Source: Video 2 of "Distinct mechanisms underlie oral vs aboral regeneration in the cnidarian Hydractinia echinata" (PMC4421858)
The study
The authors remove polyps from their colony, cut off the head (oral end) or the stolons (aboral end), and follow what the tissue and its stem cells, called interstitial cells or i-cells, do afterwards.

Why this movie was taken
To watch individual i-cells in a living polyp after decapitation. The polyp is transgenic, with GFP (green) under the control elements of Piwi1, a stem cell marker. The animals are mosaic, so not every Piwi1-positive cell is green. Grey appears to be transmitted light. Single panel, Andor spinning disc confocal, polyp isolated from its colony, decapitated and embedded in low-melt agarose in seawater. The methods give one image or stack every 5 min; the time after decapitation at the first frame is not stated. No clock or scale bar is visible. The white circle, added by the authors, marks what they follow. The orientation is not labelled; the rounded end at the top is probably the oral end.

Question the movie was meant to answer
What do individual Piwi1-GFP cells, in particular the circled one, do over time in a decapitated polyp?

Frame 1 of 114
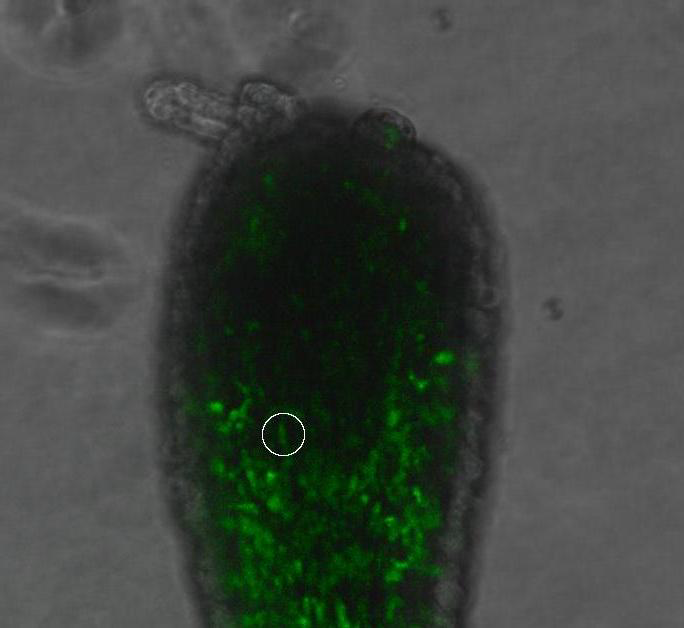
This decapitated polyp is a hollow tube of two epithelia, an outer epidermis and an inner gastrodermis, separated by a thin mesoglea. Work in *Hydractinia* places the i-cells between the epidermal cells, mostly in a band in the lower body column of feeding polyps, where they self-renew and supply neurons, stinging cells, germ cells and other lineages. The head normally has few of them, so a polyp that loses it must make new tissue from local cells, from i-cells arriving from below, or from both. Following single Piwi1-GFP cells can show whether they travel, divide or stay put.

At this point the presumed oral end is already rounded with no gaping wound, so the cut has probably closed. The small projections there could be tentacle remnants, early buds or extruded tissue; one contains some GFP signal. Piwi1-GFP cells crowd the column farther down and thin out to scattered, dimmer cells toward the tip. Because the animal is mosaic, unlabelled i-cells may be there too, and lasting GFP could mark recent i-cell progeny.

The circled cell is faint and lies at the oral fringe of the crowd, elongated along the body axis. That shape would suit a migrating cell, but one frame cannot show movement.

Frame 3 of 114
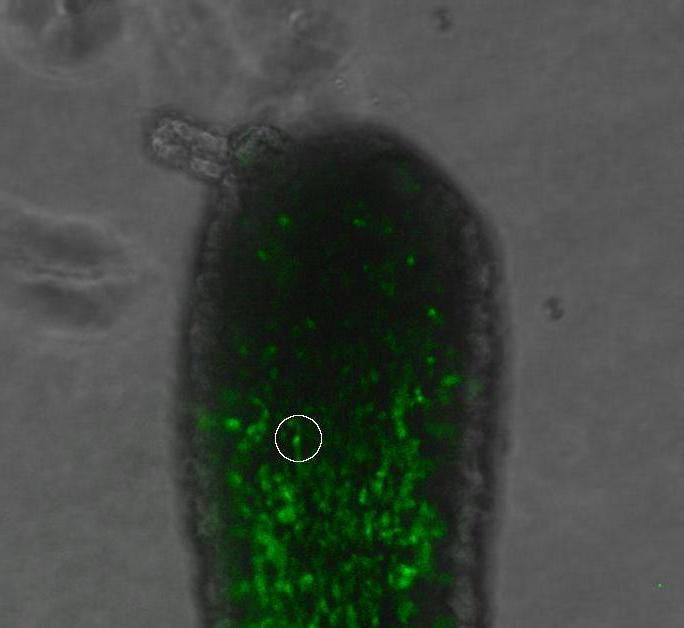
The polyp's body wall is still contractile, and over these two intervals (about 10 minutes at the stated rate) it moves the whole labelled population. Scattered Piwi1-GFP cells near the tip shift aborally, farther than those in the crowd, so the column between them shortens. The upper column narrows while the lower part widens slightly. In hydroids, epitheliomuscular cells contract against fluid in the gastric cavity, which would explain this, though some tilting or rolling is likely too, since the small GFP-containing projection at the tip drops out of view.

Most displacement here is therefore carriage by tissue, not migration. The circled cell largely moves with its neighbours; any oral gain on them is too small to trust. Its form is clearer: a compact, brighter body with a thin process trailing aborally. That could be a migrating cell's rear or a differentiating progeny's process, and a change of focus may have revealed it. It shows no division.

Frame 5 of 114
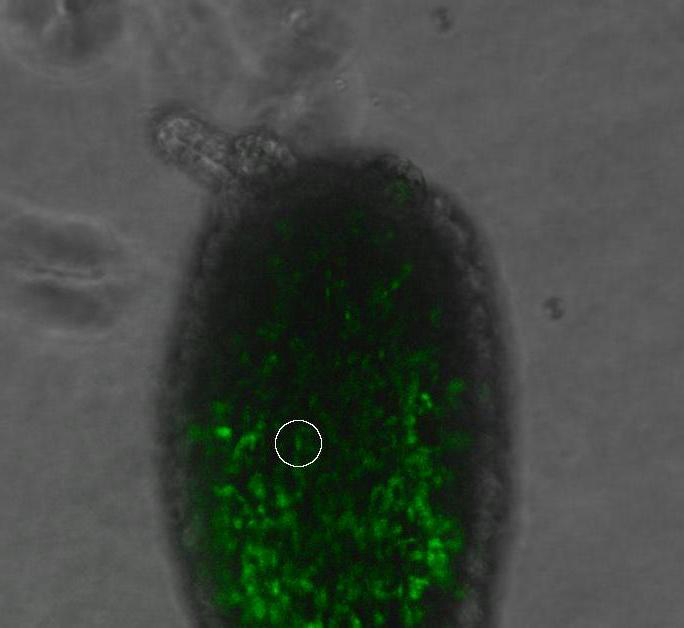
The polyp is still contracting: its tip sinks aborally while the column swells into a barrel, as expected when epitheliomuscular cells shorten a fluid-filled tube. The wall spreads the Piwi1-GFP cells with it, so the groups on either flank move apart and the middle looks sparser. A small GFP-containing structure emerges on one shoulder of the tip, supporting some rolling as well.

The circled cell rides this motion, shifting slightly oralward and then back aborally in step with its bright neighbours. Its net oral gain on them remains too small to call migration, and it does not divide. It dims to a short streak along the body axis, and many cells near the tip dim too. Because GFP usually lasts for hours, ten minutes of dimming probably means the bulging wall left the focal plane, not that Piwi1 switched off. With the compact body no longer distinct, my earlier reading of an aboral process is less secure.

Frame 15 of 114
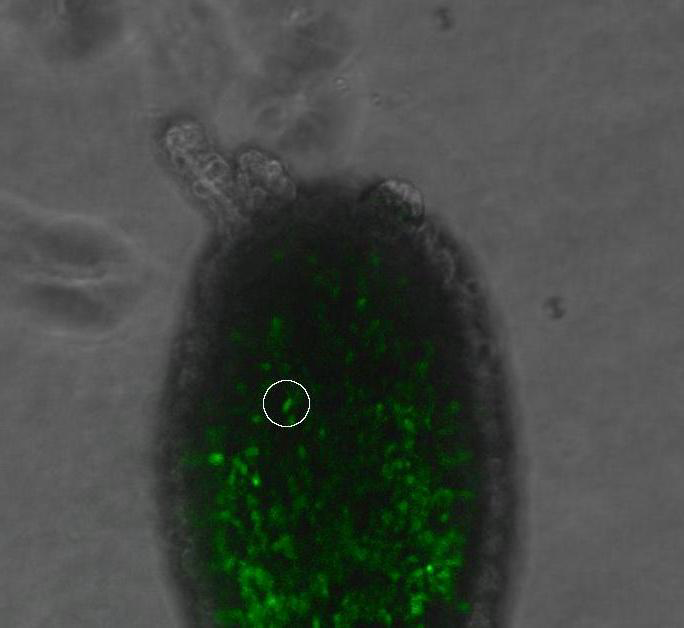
The circled Piwi1-GFP cell is now migrating toward the oral end under its own power. It began slightly aboral to the bright cell on the nearby flank, drew level, and now lies several cell lengths oral to it. That flank cell and its elongated neighbour keep roughly their arrangement. The body wall still shifts back and forth and the tip ends farther aboral, so carriage by tissue would have taken the cell the other way. Its gain is slow at first, then steady over the last 35 minutes or so, which also argues against a single contraction or roll.

The cell changes shape as it goes, from a streak to a longer form with a faint oral extension, then a bent form and finally a compact, brighter body. The extension could be a leading process, probably actin-driven, probing between epithelial cells, though focus changes contribute. I see no division. Most of the crowd stays behind, so this is individual movement, perhaps guided by wound signals, which this movie does not test.

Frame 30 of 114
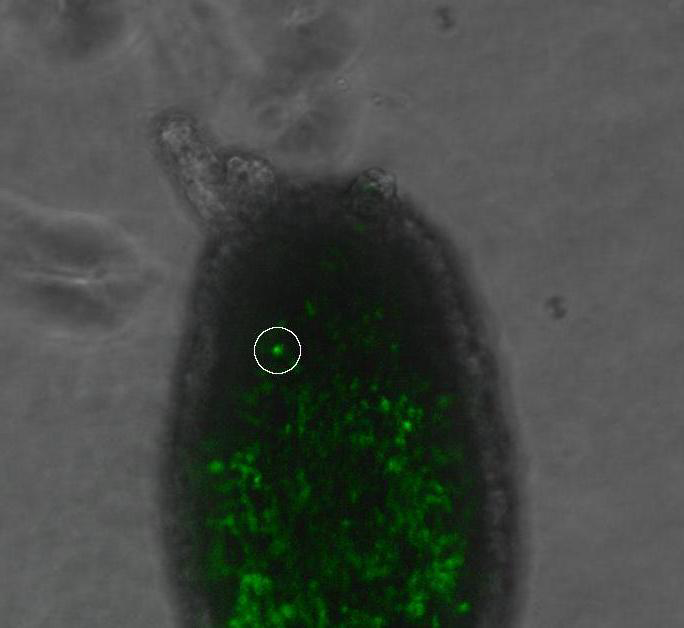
The circled Piwi1-GFP cell keeps migrating orally through the epithelium, but in steps rather than steadily. Measured against the bright cell on the nearby flank, it gains several cell lengths over about 75 minutes at the stated rate. Most of that comes in two advances of around 10 minutes each, separated by a pause of about 30 minutes and followed by a stall. Contraction repeatedly widens and narrows the column, yet the cell keeps its lead and ends closer to the tip, so tissue carriage alone is a poor explanation.

Its shape varies along the way. It is an axial streak, then a compact body with a faint oral process just before the second advance, and finally round and bright during the stall. This suggests extending, pulling forward and rounding up, probably through actomyosin, although focus contributes. Rounding could also precede mitosis, but I see no division.

The mid-column crowd appears to surge orally, then retreats and returns as the body wall changes shape, so I do not read that as mass migration.

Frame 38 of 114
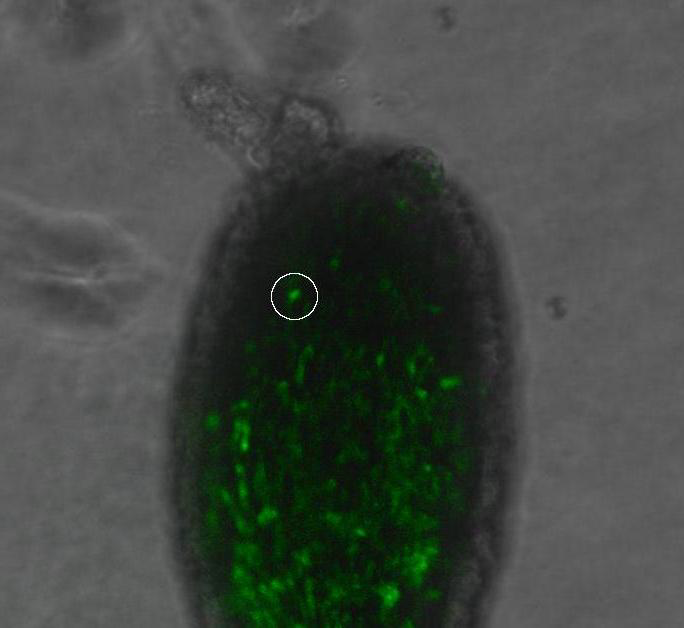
The circled Piwi1-GFP cell is mostly stalled. Over these 40 minutes at the stated rate it gains at most about one cell length on the bright flank cell, mainly in the first 15 minutes, then roughly holds that distance. Its conspicuous oral jump at the end is carriage: the polyp extends and bends, taking the tip, flank cell and circled cell oralward together. Epitheliomuscular relaxation or recoil would explain that, and the stepwise pattern of migration still holds.

The cell dims and a fainter spot appears beside it midway, then a single compact cell returns, slightly elongated obliquely. The spot could be a short process or another cell passing through focus. Since no lasting pair forms, the earlier rounding now looks less like preparation for mitosis.

Many mid-column Piwi1-GFP cells end as axial streaks. Stretching of the wall probably contributes, so the shape alone does not show that they are migrating. Sparse GFP cells near the tip reappear and fade with the wall's movement, which is not convincing evidence of new arrivals.

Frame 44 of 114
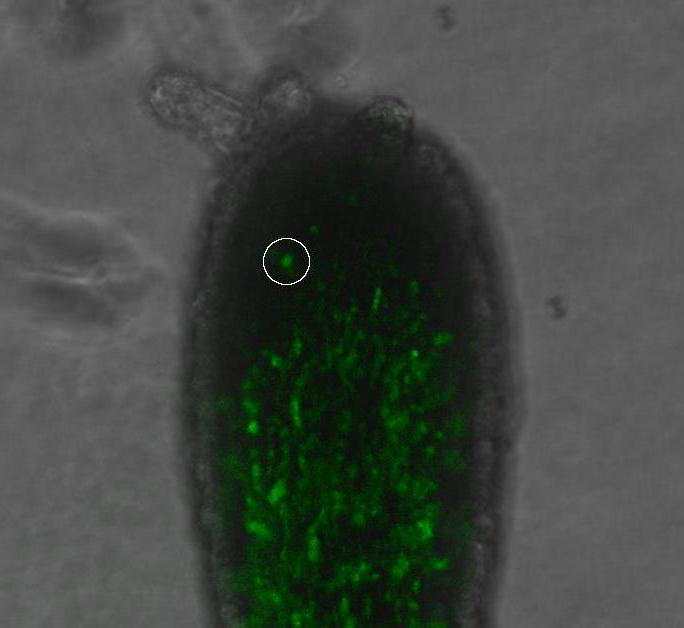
The circled Piwi1-GFP cell has paused again, and over about 30 minutes at the stated rate most of its movement is carriage by the body wall. It gains a little over one cell length on the nearby flank cell, but none on the bright cell of the opposite flank, on the fainter cell just oral to it, or on the tip. Bending or rolling therefore explains that small gain better than migration does.

The cell fades midway, and its identity is least certain there. About 15 minutes in, the authors' circle sits on dim tissue roughly three cell diameters oral to a faint spot that keeps the cell's place relative to its neighbours, then returns to the expected place at the next time point. That leap and return is therefore probably a misplaced mark, not a dash by the cell. A short axial streak and then a compact body follow; focus probably accounts for the dimming, and no pair of daughters appears.

Late in the interval the polyp extends orally and its lower column narrows, as when the wall elongates around its fluid-filled cavity. Many axial Piwi1-GFP streaks now lie closer behind the circled cell in mid-column. Because most of that change comes in the last step, together with the wall movement, a shift of tissue and focus is likelier than collective migration, though some of these cells could be starting to advance.

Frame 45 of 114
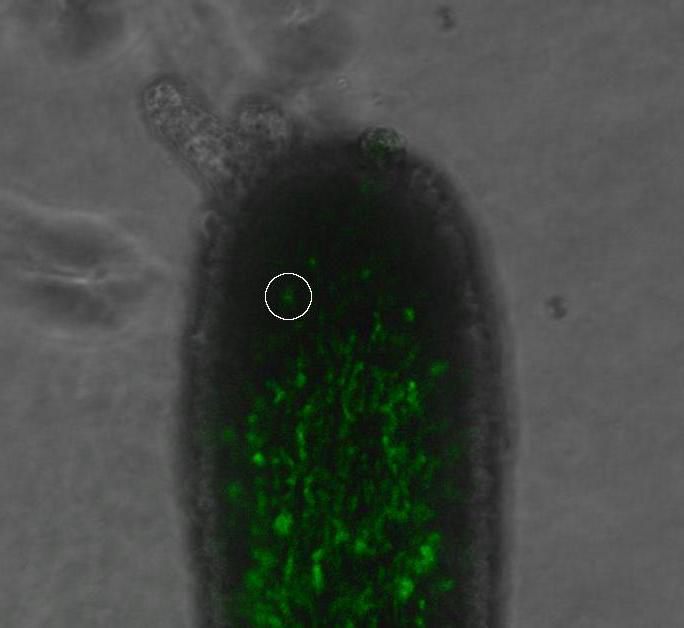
The polyp pulls back aborally in a single step (about 5 minutes at the stated rate), and the circled Piwi1-GFP cell is carried with it. The tip, the cell just oral to the circled one, the bright cells on both flanks and the crowd below all shift by similar amounts. The visible column moves almost as a unit, with little shortening or widening, so the epitheliomuscular contraction is probably strongest farther down, outside the field. It undoes much of the recent oral extension.

The circled cell gains nothing on its neighbours. Its slight loss on the flank cell is less than a cell diameter, so it is still paused rather than migrating back. It dims to a diffuse spot, while many mid-column cells sharpen into fine axial streaks and GFP reappears in a projection at the tip. These opposite changes fit the wall tilting through focus better than changing Piwi1 expression. I see no division.

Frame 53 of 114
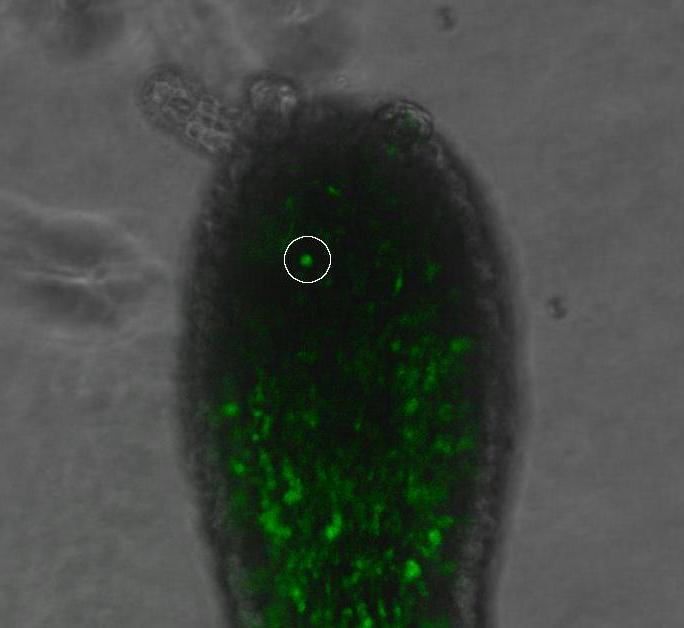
The polyp balloons its upper column while its lower column narrows, then extends orally again. Regional contraction of epitheliomuscular cells around the gastric fluid would explain this change over about 40 minutes at the stated rate.

The circled Piwi1-GFP cell is still largely carried by tissue. It gains about one cell diameter on both flanks, mostly in one 5-minute step, but a streak-shaped cell across the column advances just as far. Local stretching or rolling of the upper wall therefore explains the gain at least as well as renewed migration of either cell. It passes from a faint oblique streak to a bright, nearly circular body that has kept this form for about the last 15 minutes. Focus contributes, and such rounding would fit either a paused cell or one preparing for mitosis. I see no division.

The Piwi1-GFP streaks in mid-column largely disappear while flank cells persist, leaving the circled cell more isolated. The bulging wall probably left the focal plane, so this weakens the idea that those cells were beginning to follow it.

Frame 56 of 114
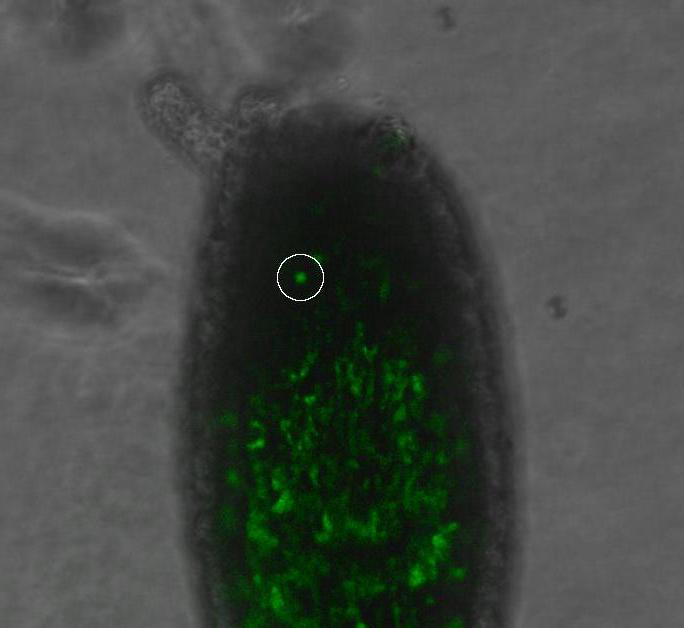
The polyp's body wall redistributes its volume over these 15 minutes at the stated rate: the lower column widens, the bulge above slims, and the tip ends farther aboral. The wall sinks, rebounds orally and sinks again, as expected if epitheliomuscular cells shift gastric fluid between regions.

The circled Piwi1-GFP cell rides each swing. It ends up to about one cell diameter aboral relative to the flank cells and the streak across the column, which offsets its recent gain and supports local wall deformation over renewed migration; I would not call it backward crawling. It stays almost perfectly circular, has now been round for about 30 minutes, and was brightest one step before the end. A resting cell could look like this, but sustained rounding during a pause also fits a cell entering mitosis. I see no division.

Axial Piwi1-GFP streaks refill mid-column in the first 5-minute step, too abruptly for cells crawling in or newly making GFP, while several cells near the tip fade. This strengthens the view that the wall had left focus.

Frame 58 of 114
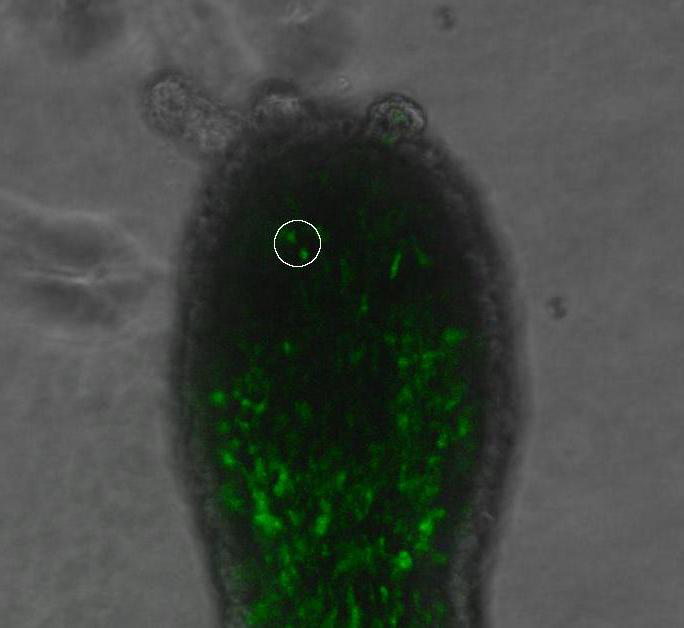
The circled Piwi1-GFP cell very probably divides. Round for about half an hour, it draws out obliquely into two joined lobes within about 5 minutes at the stated rate, and 5 minutes later is two separate, smaller spots about two cell diameters apart. The two spots carry nearly equal GFP signal, and together about as much as the single body had. That is expected when one cell splits its cytoplasm between two daughters, and not when a second cell enters focus and adds its own. Mitotic rounding, cytokinesis and daughters moving apart give the order seen. A travelled Piwi1-GFP cell can thus still proliferate, adding cells nearer the lost head, though this does not show whether the daughters remain stem cells. No chromosomes are labelled, so the case rests on shape and shared signal.

A faint neighbour seen before still lies apart from the pair, so it is not the new partner. The aboral spot advances about as far as the flank cells and the streak across the column, so it is mainly carried; the oral spot lies farther ahead. Meanwhile the lower column narrows and the upper column bulges, and mid-column GFP thins, probably through renewed epitheliomuscular contraction and loss of focus.

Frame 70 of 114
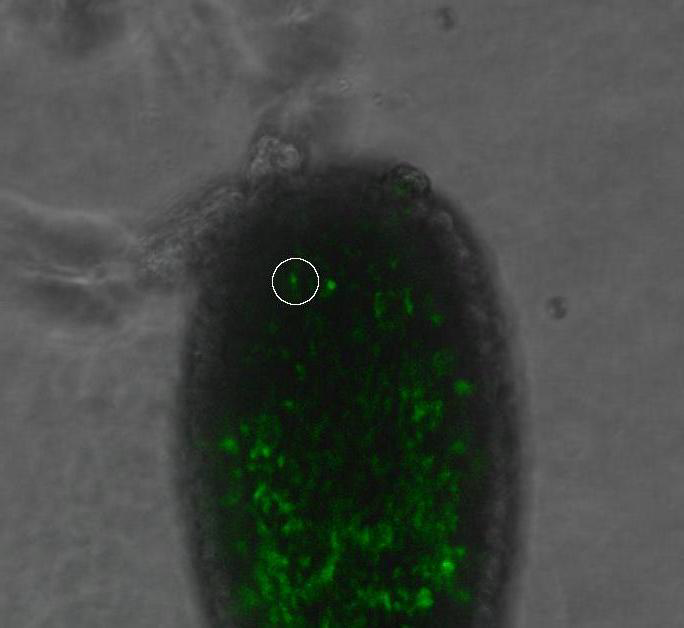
The two presumed daughters of the circled Piwi1-GFP cell separate, and the circle now follows the oral one. The aboral daughter stays distinct for one more time point, then dims to a trace at about 10 minutes. A faint oblique streak next appears on the same side, slightly farther out; it brightens, draws level with the circled cell over about 15-20 minutes, rounds up and stays beside it to the end. The successive positions make a nearly continuous path, so this is probably the aboral daughter moving up alongside its sister. One uncertainty remains: an older faint neighbour lay just oral on that side, and the streak joins it before rounding up, so the later spot could be that cell or both. This affects who the neighbour is more than whether the split happened.

The circled cell gains no clear ground on the flank cells or those across the column. It fades, then returns as a short axial streak, so it is probably being carried rather than migrating.

The polyp first extends into a straighter tube, filling mid-column with axial streaks. In the last 5-minute step the whole visible column is pulled back aborally while its upper part shortens a little, and those streaks fade. Epitheliomuscular contraction, probably strongest farther down, and loss of focus explain this better than i-cells advancing and retreating together.

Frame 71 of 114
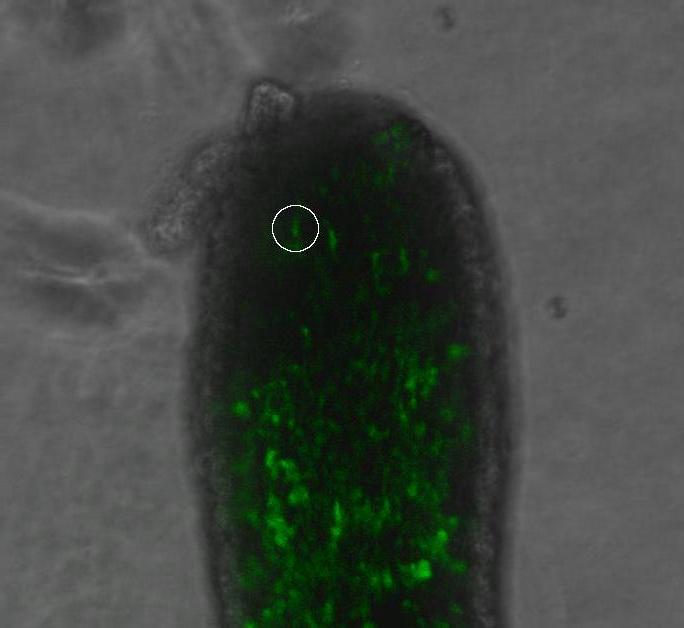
The polyp re-extends in one step (about 5 minutes at the stated rate), undoing much of its recent shortening. The column slims along its length, and oral displacement grows from the lower crowd through the flank cells to the tip. That gradient means the wall is stretching, not just sliding, probably as epitheliomuscular cells relax or squeeze the column around its gastric fluid.

The circled Piwi1-GFP cell is mainly carried with it. It moves slightly farther than its bright neighbour and the streaks across the column, but by no more than about a cell diameter, too little to call migration in one step. The neighbour, the possible daughter, changes from round to an axial streak while the circled cell becomes a longer, fainter one. Wall stretch and focus could both cause this, so streak shape alone remains poor evidence of crawling. The pair persists, which is compatible with division but does not establish kinship.

GFP-containing cells near the tip come into clearer view, too abruptly for arrival by migration; rolling or refocusing is likelier.

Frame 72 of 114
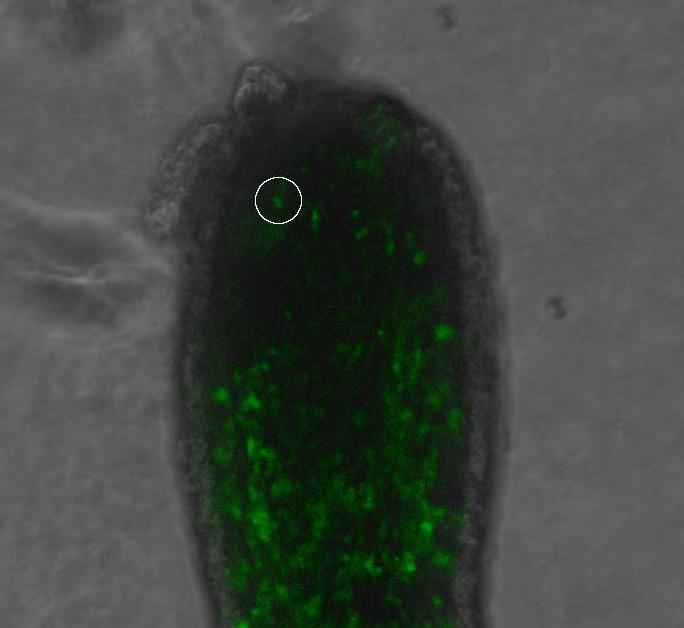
The polyp keeps extending orally for a second step (about 5 minutes at the stated rate) while its column sways toward the circled cell's flank. Oral displacement again grows from the lower crowd to the flank cells and levels off near the tip. This fits continued stretching of the lower wall, probably by epitheliomuscular relaxation or squeezing of the gastric fluid, with the upper column carried along.

The circled Piwi1-GFP cell shares most of this motion, but gains slightly on its bright neighbour, the cells across the column and the tip. The gain is about a cell diameter at most. Since it follows a similar small gain, migration may be resuming, though local wall strain or refocusing could still explain it. The cell looks compact again while its neighbour, the possible daughter, stays an axial streak; neither divides, and their kinship remains unproven.

Mid-column streaks fade as the two flank groups spread slightly apart, probably because the wall between them curves out of focus.

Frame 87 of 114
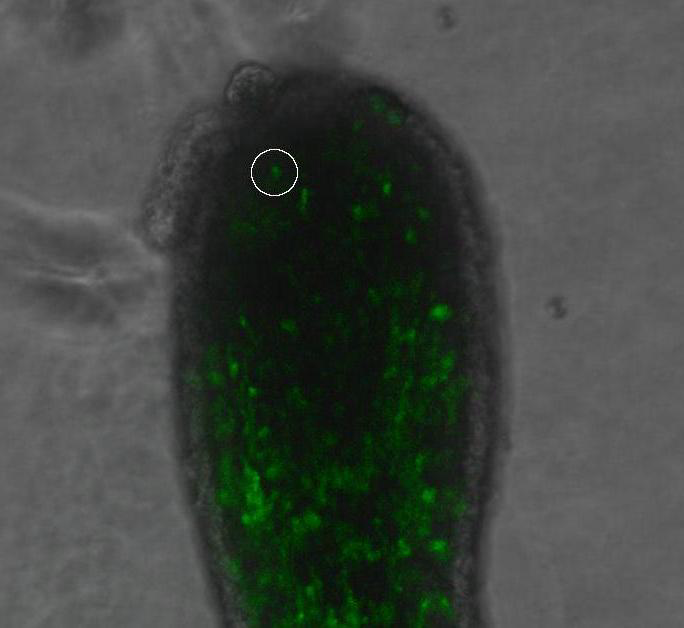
The circled Piwi1-GFP cell completes a fresh oral run in the first 15 minutes at the stated rate, then stalls for the rest of these 75 minutes. It gains about two cell diameters on the bright cells of both flanks as an axial streak. Added to the small gains of the two previous steps, that makes about four diameters in 25 minutes on both flanks, and two to four on nearer cells across the column. The wall was re-extending for part of this time, but the cell also moves forward as a fraction of the flank-to-tip distance, and it nears the tip. Stepwise migration therefore explains the run better than stretch alone. Afterwards the cell is compact, holds its lead and fades, and by the end it has given back up to about half of the gain made in this interval.

The cell ends nearer the tip. Because the flank-to-tip distance is almost unchanged over the interval, compression of the upper wall adds little to that, although the polyp as a whole shifts slightly orally and its lower column narrows, probably through epitheliomuscular contraction.

The possible daughter trails the circled cell by about two diameters, appears level with it for a few time points, then trails aborally again as a streak. A second spot is visible nearby during that spell, so its identity is not certain. Both remain close, and I see no new division.

